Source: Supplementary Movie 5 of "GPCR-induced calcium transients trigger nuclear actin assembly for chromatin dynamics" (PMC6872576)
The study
The authors use live imaging of cultured mouse NIH3T3 fibroblasts to ask how signals from outside the cell, and calcium signalling inside it, relate to actin filaments in the nucleus.

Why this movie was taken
It records a calcium sensor and a nuclear actin probe in the same living cell during drug treatment. Left panel (gray): nAC-mCherry, an anti-actin nanobody carrying a nuclear localization sequence, stably expressed. Middle panel (green): GCaMP6f, transfected, a calcium sensor that is brighter when calcium is higher. Right panel: a graph drawn as the movie runs, time in seconds; green is GCaMP6f signal in the cytoplasm, blue is GCaMP6f signal in the nucleus, and gray/white is presumably the unevenness (spatial intensity variance) of nAC-mCherry, used as a measure of actin filaments. Thapsigargin (1.5 µM), which blocks pumping of calcium into the ER, is added at time zero. One image every 2 s, printed clock 0 to 232 s. Scale bar 10 µm.

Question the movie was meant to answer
Do the calcium signal and the nuclear actin probe change after thapsigargin, and if so, when, where and in what time relation to each other?

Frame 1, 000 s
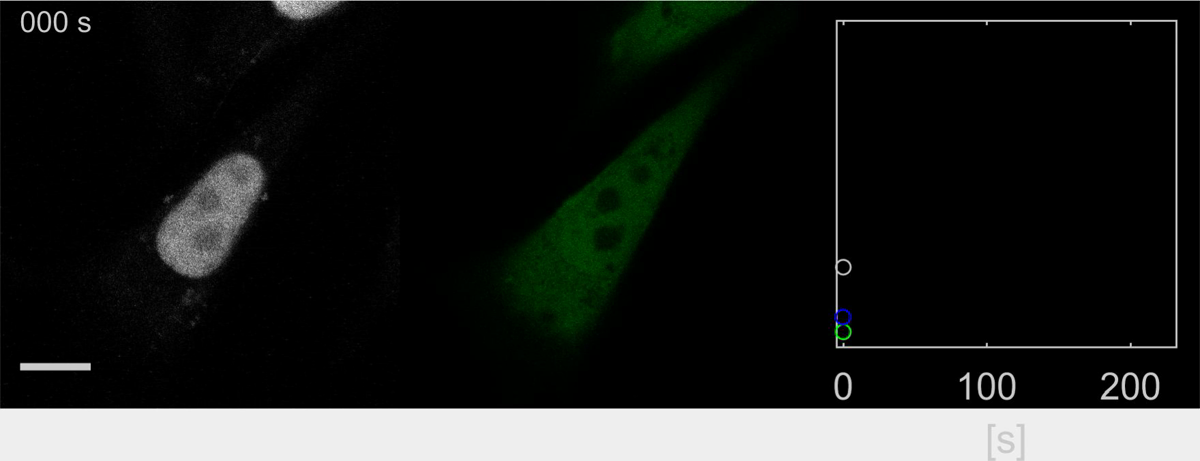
This fibroblast is at rest, with low calcium and no visible actin filaments in its nucleus. Resting fibroblasts keep free calcium near 100 nM because SERCA pumps load it into the ER, balancing a steady passive leak, while plasma membrane pumps export the rest. Thapsigargin blocks SERCA, so the leak should go unopposed and empty the store into the cytosol. Store depletion can then open calcium entry channels at the plasma membrane. Calcium can reach the nucleus through nuclear pores, or be released from the nuclear envelope, which is continuous with the ER. The experiment asks whether such a rise, without a receptor being stimulated, is followed by actin assembly in the nucleus.

GCaMP6f is dim throughout the spindle-shaped cell and in its neighbour, with the nuclear trace slightly above the cytoplasmic one. That offset may reflect sensor amount or accessible volume rather than higher nuclear calcium. The nAC-mCherry nanobody fills the nucleoplasm diffusely, as expected if it is free or bound to actin monomers and short oligomers, and it is weaker in the nucleoli, which also exclude much of the sensor. Nucleolar exclusion and detector noise probably account for much of the starting variance, so only a rise above this baseline, with visible filaments, would indicate polymerization.

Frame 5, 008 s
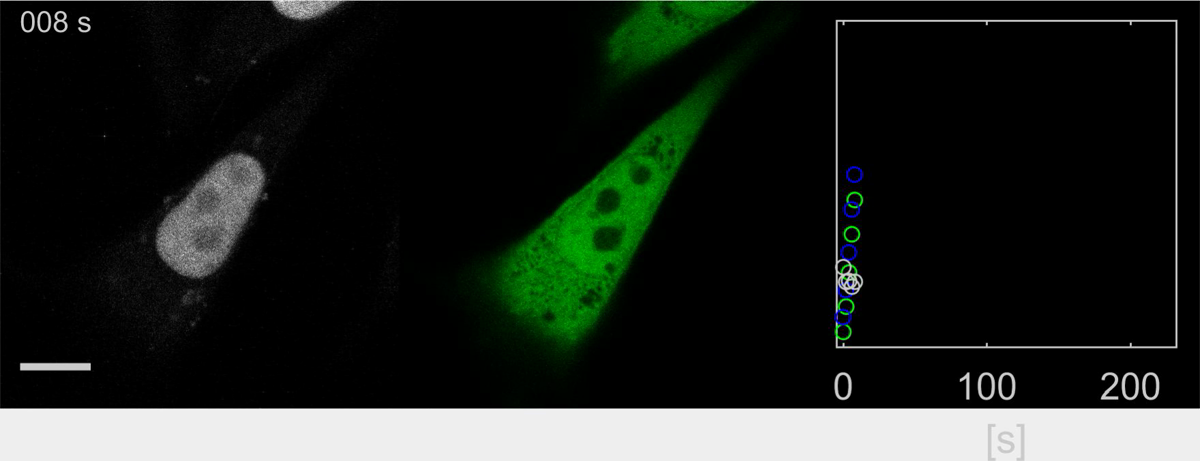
Calcium is already climbing throughout this fibroblast, while its nuclear actin has not responded. GCaMP6f brightens at every 2 s step, in a near-steady ramp rather than a spike, but the rise is not simultaneous: by 4 s the sensor has nearly doubled at the cell's broad end and rises almost as much in the nucleus, but it is only about half brighter in the tapering process and a little less in the neighbour. The drug may have reached the broad end first, or release may begin in ER-rich cytoplasm and spread. A smooth, graded rise fits ER leak left unopposed by SERCA block better than a sharp regenerative wave. Store-operated entry probably contributes little yet. The onset is fast for a drug that has to enter and block its pumps progressively (PMC10083721), so a mechanical response to the addition cannot be excluded.

The nucleus rises with the cytoplasm around it, with no lag at this sampling, consistent with calcium diffusing through nuclear pores; release from the nuclear envelope is not excluded. Vesicles and other organelles that exclude the sensor now stand out against the brighter cytosol.

nAC-mCherry remains diffuse, without filaments, and its variance dips slightly and then stays flat. The calcium rise therefore precedes any detectable nuclear actin assembly.

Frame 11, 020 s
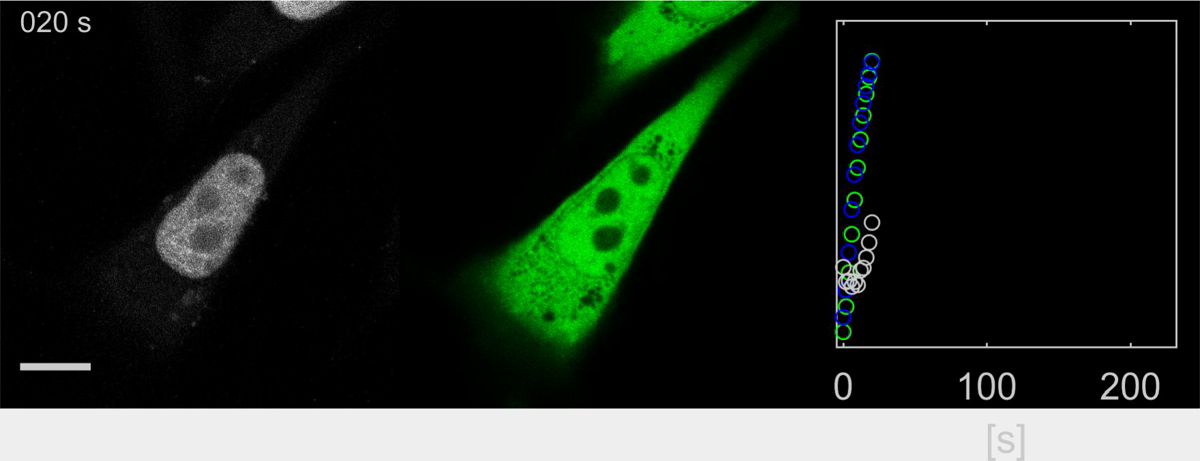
Actin has begun to polymerize inside this nucleus, about 10 s after calcium started to climb. nAC-mCherry variance leaves its flat baseline at about 12 s, and at 16 s the nanobody marks a distinct curved strand beside the lower nucleolus. By 20 s more streaks cross the nucleoplasm and the nucleoli darken relative to it, as expected if nanobody moves from a diffuse pool onto filaments. The strand does not come from GCaMP6f bleed-through: the sensor has brightened almost fourfold while total nuclear nAC-mCherry has dipped slightly, and the sensor itself shows no strand.

Calcium is still rising, but by smaller steps, as extrusion, a shrinking store or sensor saturation would produce. The cytoplasmic trace has caught up with the nuclear one. The order supports calcium acting upstream, perhaps through a calcium-responsive formin: in other cells INF2 drives actin assembly at the ER within seconds of calcium influx (PMC5140269), and in NIH3T3 nuclei calcium-triggered filaments need the inner nuclear membrane protein SUN2, which associates with INF2 (PMC11549082). Nothing here identifies the nucleator.

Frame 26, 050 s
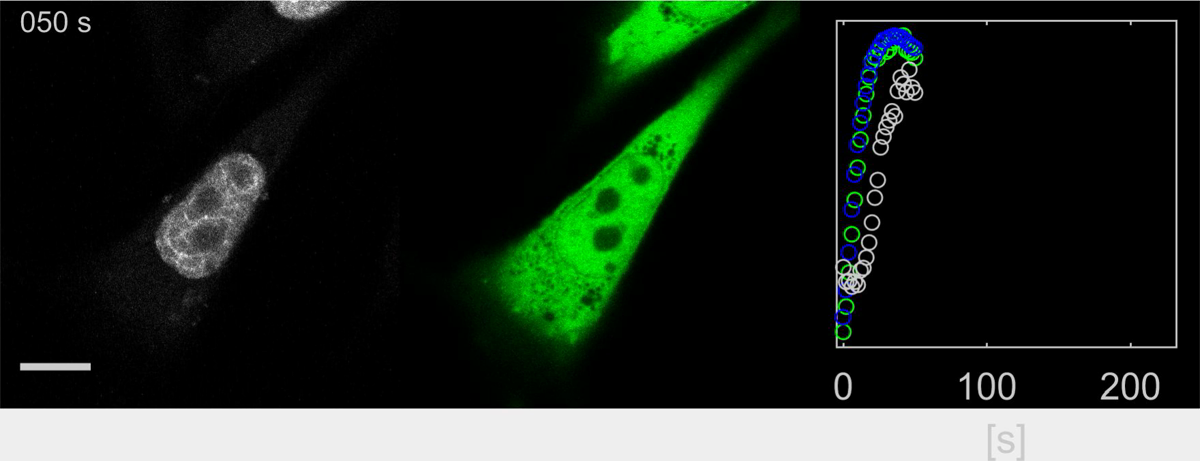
Actin has now assembled into a visible filament network in this nucleus, and assembly is slowing just as calcium peaks. nAC-mCherry has moved into bright, thin strands along the nuclear edge, around the nucleoli and across the space between them. The gaps between strands and the nucleoli darken while the sensor's own nucleolar contrast stays the same, as expected if nanobody is drawn from a diffuse pool onto filaments rather than the focus changing. Its variance climbs fastest up to about 28 s, then more slowly, and levels off from about 40 s.

GCaMP6f bends over gradually between about 16 and 24 s, peaks around 36 to 42 s, latest in the tapering process, and has just begun to dip in both compartments. Most of the actin rise therefore occurs while calcium is already high and nearly flat, which argues against bleed-through and suggests that sustained calcium sets an assembly rate rather than a fixed amount of filament. The plateau probably reflects leak and entry balanced by plasma membrane extrusion, though sensor saturation could flatten it. The actin plateau could mean monomer depletion or turnover matching assembly.

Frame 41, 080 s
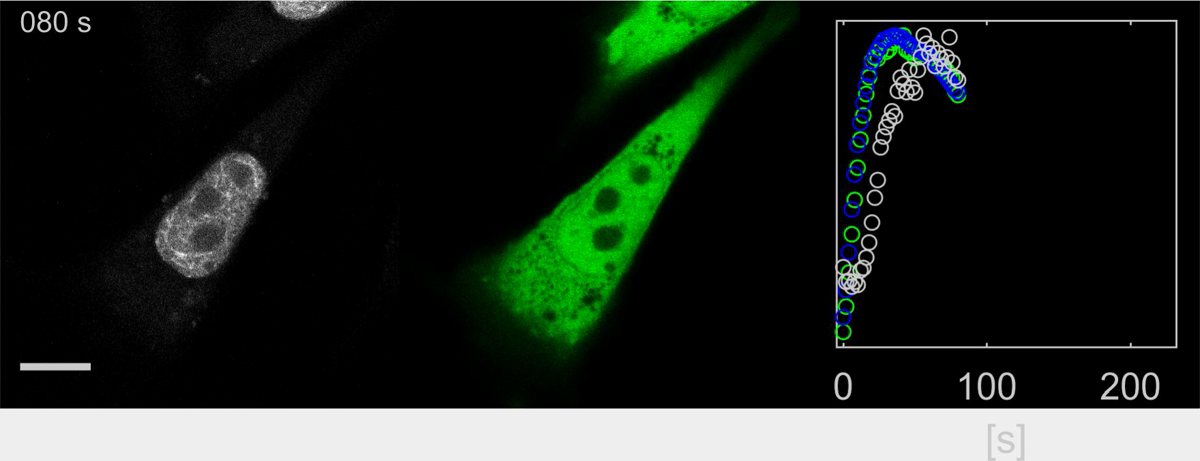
Calcium is now being cleared from this fibroblast, while its nuclear actin network persists. GCaMP6f falls steadily in nucleus and cytoplasm together, losing about a fifth of its rise by 80 s. With SERCA blocked, clearance probably relies on plasma membrane pumps and exchangers, with some mitochondrial uptake, as ER leak wanes. Any store-operated entry is not enough to hold the peak. The matched traces fit free exchange through nuclear pores, although bleaching could add to the decline.

Actin assembly had not finished at 40 s, as I suggested: nAC-mCherry variance climbs again to a maximum near 56 s, after calcium has peaked, then stays high but scattered. Strands still surround the nucleoli and line the nuclear edge, but their pattern shifts, suggesting turnover or movement through the focal plane. The lag could reflect filaments outlasting the calcium signal or calcium still above an assembly threshold. The final variance dip is too close to the scatter to call disassembly.

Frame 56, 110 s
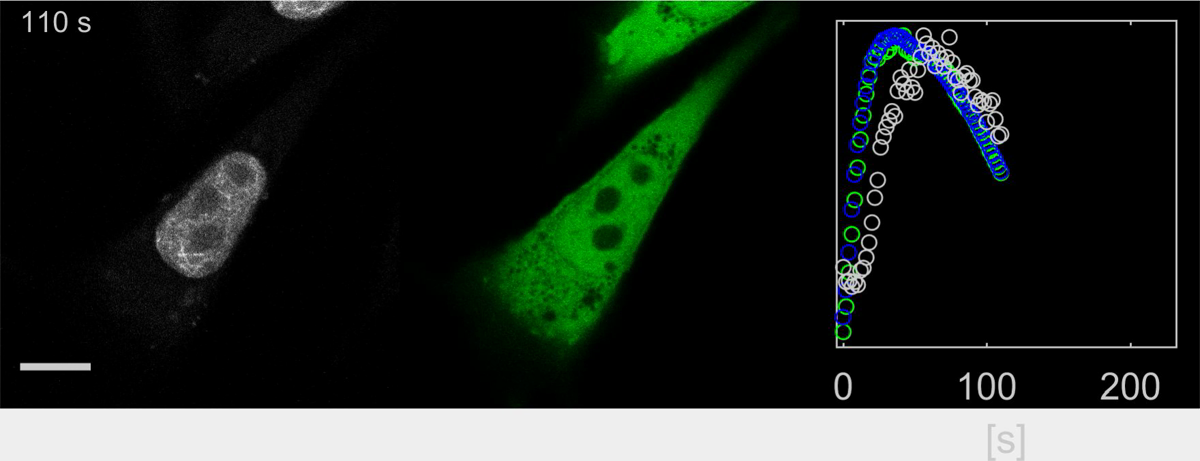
This nucleus has begun to lose actin filaments as calcium leaves the cell's cytosol and nucleoplasm, so the network looks reversible. nAC-mCherry variance falls through its scatter from about 80 s and, allowing for bleaching, has lost about a third of its rise by 110 s. The dip I would not call disassembly at 80 s was probably its start. The network thins rather than vanishes: many strands still ring the nucleoli and the nuclear edge, and a sharp, nearly straight bundle stands out beside the lower nucleolus, while the nucleoli fill in again, as expected if nanobody returns to a diffuse pool. Focal drift is an unlikely cause, since the same nucleoli keep their contrast in the sensor channel.

GCaMP6f has lost nearly half its rise, similarly in both compartments. Its fall is steeper than before 80 s, which argues against bleaching as the main cause and fits continued extrusion with a waning leak, or the sensor leaving saturation. Actin trails calcium down as it did up, so assembly probably needs ongoing calcium while existing filaments turn over, perhaps through cofilin.

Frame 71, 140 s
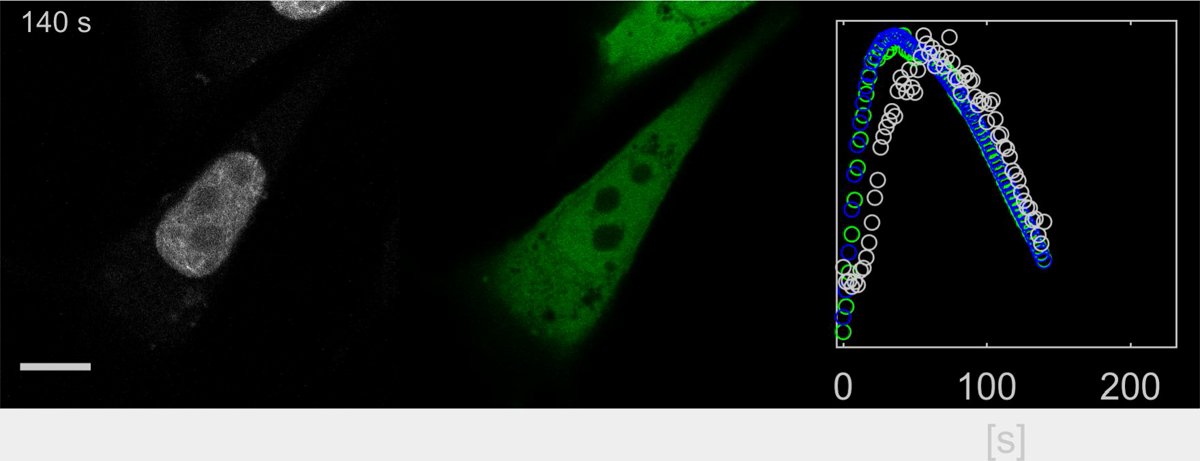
This nucleus has now taken apart most of its actin network as calcium continues to leave the cell. nAC-mCherry variance falls faster than before 110 s; allowing for bleaching, it has lost roughly 70 percent of its rise by 140 s. The straight bundle beside the lower nucleolus thins and breaks up between about 130 and 138 s, and at 140 s short strands remain between that nucleolus and the nuclear edge, in an otherwise more diffuse nucleus. Loss of this texture fits depolymerization into a soluble pool better than bleaching or focal drift, since the nucleus keeps its outline and the sensor keeps its nucleolar contrast.

GCaMP6f falls along a nearly straight line to about a quarter of its rise, with nucleus and cytoplasm still matched, so plasma membrane extrusion probably continues to outpace residual leak and any entry. Actin trails calcium by under 10 s here, less than during assembly. Such close tracking suggests short-lived filaments that need continuing calcium-dependent assembly, with turnover, perhaps by cofilin, removing them as that input fades.

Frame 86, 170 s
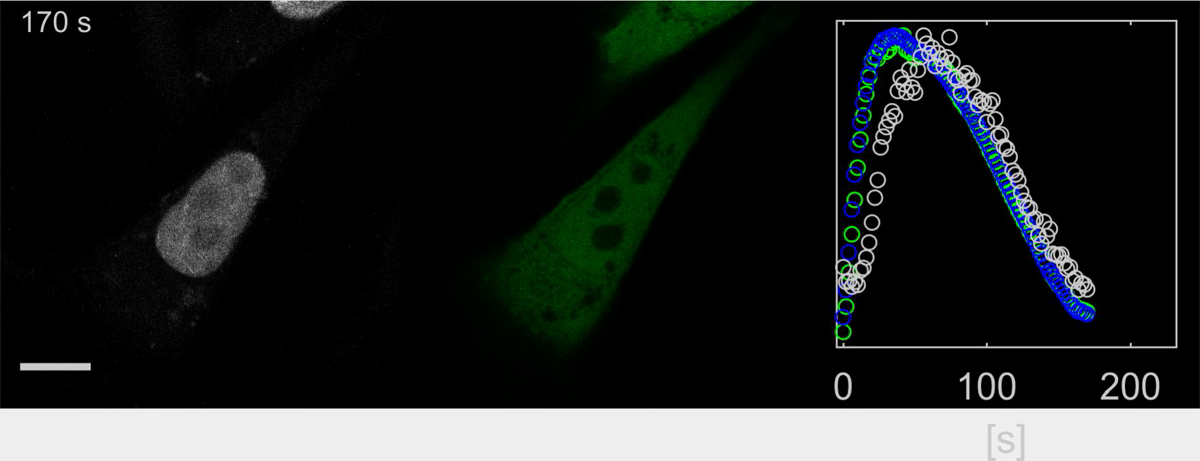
This nucleus has taken apart most of what was left of its actin network, but a few filaments persist as the fibroblast brings calcium back almost to rest. nAC-mCherry variance as plotted reaches its pre-assembly level by about 166 to 170 s, but the nucleus has also lost about 30 percent of its brightness, which lowers variance on its own. Allowing for that, about a tenth of the actin rise remains, and a short strand at the nuclear edge below the lower nucleolus and faint streaks beside the nucleoli can still be seen. Elsewhere the nanobody is diffuse. These last filaments may be bundled, anchored or simply slower to turn over.

GCaMP6f keeps falling to about 160 s, then bends toward a plateau at under a tenth of its rise. Nucleus and cytoplasm still match closely, and the neighbour, which responded later, dims as well, though it remains brighter. With SERCA presumably still blocked, plasma membrane extrusion is probably nearing balance with residual leak and entry. A largely emptied ER would explain a weak leak. The lack of a sustained plateau does not rule out store-operated entry, because in HEK293 cells plasma membrane pumps return bulk calcium to rest while entry continues (PMC11234650). Actin's decline supports a transient response that follows calcium, without proving causation.

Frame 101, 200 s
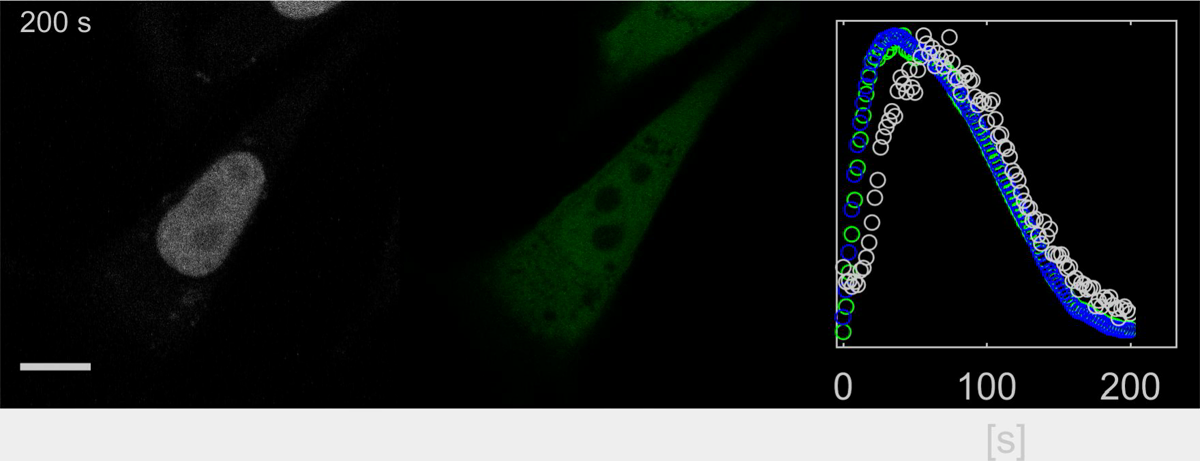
This fibroblast has brought its calcium essentially back to rest, and the last filaments have gone from its nucleus. The plateau I expected at 170 s was only a slowdown: GCaMP6f keeps creeping down in both compartments, by smaller steps, to about its starting level. With SERCA presumably still blocked, plasma membrane extrusion is probably close to balancing whatever still leaks or enters, and no late rise shows entry overwhelming it. The cytoplasmic trace now sits slightly above the nuclear one, reversing their initial order, but the gap is too small to claim a calcium gradient.

Faint streaks beside the lower nucleolus last until about 190 s; by 200 s nAC-mCherry is diffuse around the nucleoli. The plotted variance drifts below its pre-drug baseline, but the nucleus has lost over a third of its brightness. Allowing for that, unevenness only now returns to its starting level, so the drift needs no loss of filaments that were present before the drug. Full disassembly therefore comes some 20 to 30 s later than the plotted variance suggests.

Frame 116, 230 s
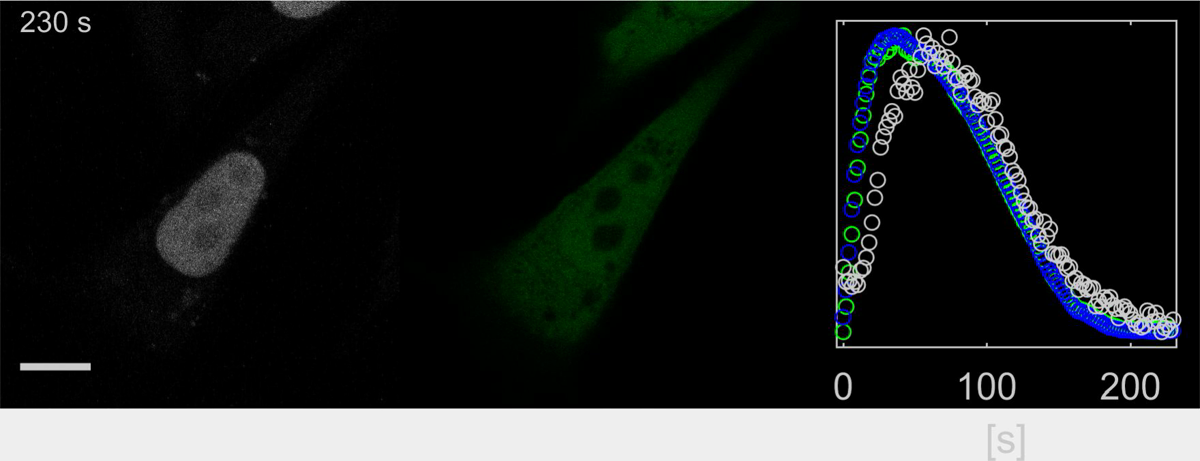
This fibroblast has settled into a new calcium balance, with no second calcium rise and no new actin filaments in its nucleus. GCaMP6f is now flat near its starting level in both compartments, so its slow decline has ended. With SERCA presumably still blocked, plasma membrane export probably matches the remaining leak and entry without help from ER reuptake. Bleaching could hide a slightly raised calcium level, and the sensor cannot show whether the ER is empty.

nAC-mCherry remains diffuse except for the nucleoli. Its variance only scatters, with a slight further drift down that the dimming nucleus could explain by bleaching.

Over the whole record, calcium rises first, nuclear actin follows about 10 s later and peaks some 15 to 20 s after calcium, and both then fall together. That order fits calcium driving transient assembly, but one cell without a vehicle or calcium-buffered control cannot prove it or identify the nucleator.

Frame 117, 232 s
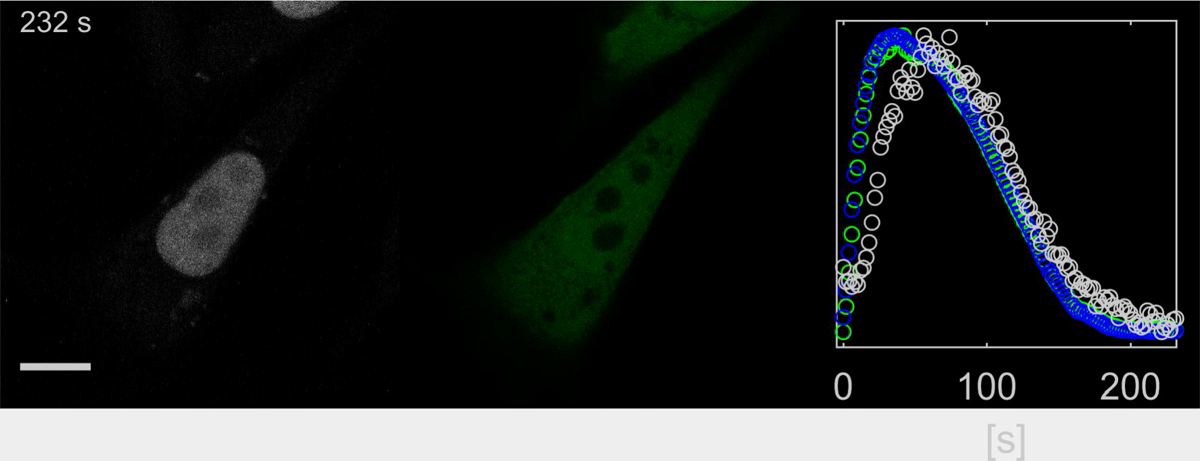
This fibroblast stays in its settled state: calcium is flat in nucleus and cytoplasm, and no actin filaments form in the nucleus. Over this last 2 s, GCaMP6f holds its floor and nAC-mCherry variance stays within its recent scatter, while the nanobody remains diffuse around the nucleoli. Plasma membrane export therefore probably still balances what leaks or enters, and nothing suggests a delayed second phase of net calcium rise within this record.

The three traces span nearly the same full height of one unlabelled axis, so each is probably rescaled to its own range. If so, the close overlap of nuclear and cytoplasmic GCaMP6f shows matched timing, not equal calcium levels, and the small offsets at start and end should not be read as gradients. The order of events, with calcium rising before nuclear actin and actin disassembling as calcium falls, does not depend on that scaling.

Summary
A resting fibroblast keeps cytosolic calcium low by pumping it into the ER with SERCA and out across the plasma membrane. With thapsigargin present to block SERCA, GCaMP6f rises from the first frames, probably because ER leak is unopposed. The broad end and the nucleus lead, the tapering process and the neighbour follow a few seconds later, and calcium peaks at about 36 to 42 s. Nuclear actin follows: nAC-mCherry variance leaves baseline at about 12 s, a first distinct strand appears at 16 s, and variance climbs fastest up to about 28 s and is highest between about 56 and 75 s. By 50 s the nanobody marks strands along the nuclear edge, around the nucleoli and between them, while the gaps and nucleoli darken. Calcium then falls, probably through plasma membrane export, and the network comes apart, mostly between 80 and 150 s. A few thin strands remain at 170 s and faint streaks until about 190 s; by 200 s none are visible and calcium is near its starting level. Both stay low to 232 s. Filament turnover would explain the disassembly, but the movie shows neither the nucleator nor the severing factors.

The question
The movie answers when and where clearly for this one cell: both signals change, transiently. Calcium rises first, with no resolvable lag between the nucleus and the cytoplasm around it (0 to 20 s). Nuclear actin starts about 10 s later, forms a network of strands (50 s), peaks roughly 15 to 20 s or more after calcium, then declines slightly behind it (110 s) until both are low (200 to 232 s). It answers causation only partly: there is no vehicle or calcium-chelated control. The strands, the delay and the lack of any rise in total nuclear nAC-mCherry argue against GCaMP6f bleed-through as the main source. The nucleus loses about 40 percent of its brightness, so plotted variance returns to baseline at about 166 to 170 s, but allowing for the dimming it does so only at about 190 to 200 s.

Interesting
1. At half-maximal GCaMP6f, nuclear actin is undetectable while calcium rises (about 8 s) but still holds roughly 60 percent of its rise while calcium falls (about 115 s). Slow activation of a nucleator, or filaments outlasting their trigger, could cause this. The lag is clear; sensor saturation and scaling make its size uncertain. In the same study's calcium-ionophore movies, strands appear in several control nuclei and I see none in INF2-knockout nuclei, though these are single fields and the knockout field briefly shifts focus. Calcium steps of set length, with a faster actin readout and INF2 or cofilin depletion, would separate the two.

2. The first strand forms beside the lower nucleolus, a straight bundle there lasts to about 136 s, and one of the last strands lies at the nuclear edge nearby. Filaments may be nucleated or anchored at such sites. The nucleolar borders are not richer in strands than the rest of the nucleoplasm once the network is full, so any preference concerns the early and late filaments, in one focal plane; my confidence is low. Fast 3D imaging with nucleolar and lamina markers would test it.

3. Calcium returns to near baseline within about three minutes, without a sustained plateau. That does not show that store-operated entry is absent: in HEK293 cells plasma membrane pumps return bulk calcium to rest while entry continues (PMC11234650), and in MCF-7 cells thapsigargin without external calcium gave too small a rise to trigger actin assembly at the ER (PMC5140269). Entry may therefore have helped build the roughly fourfold GCaMP6f rise here, but external calcium is unknown. Repeating this in calcium-free medium and then adding calcium back, with an ER calcium sensor, would show whether leak alone is enough and whether entry alone rebuilds nuclear actin.

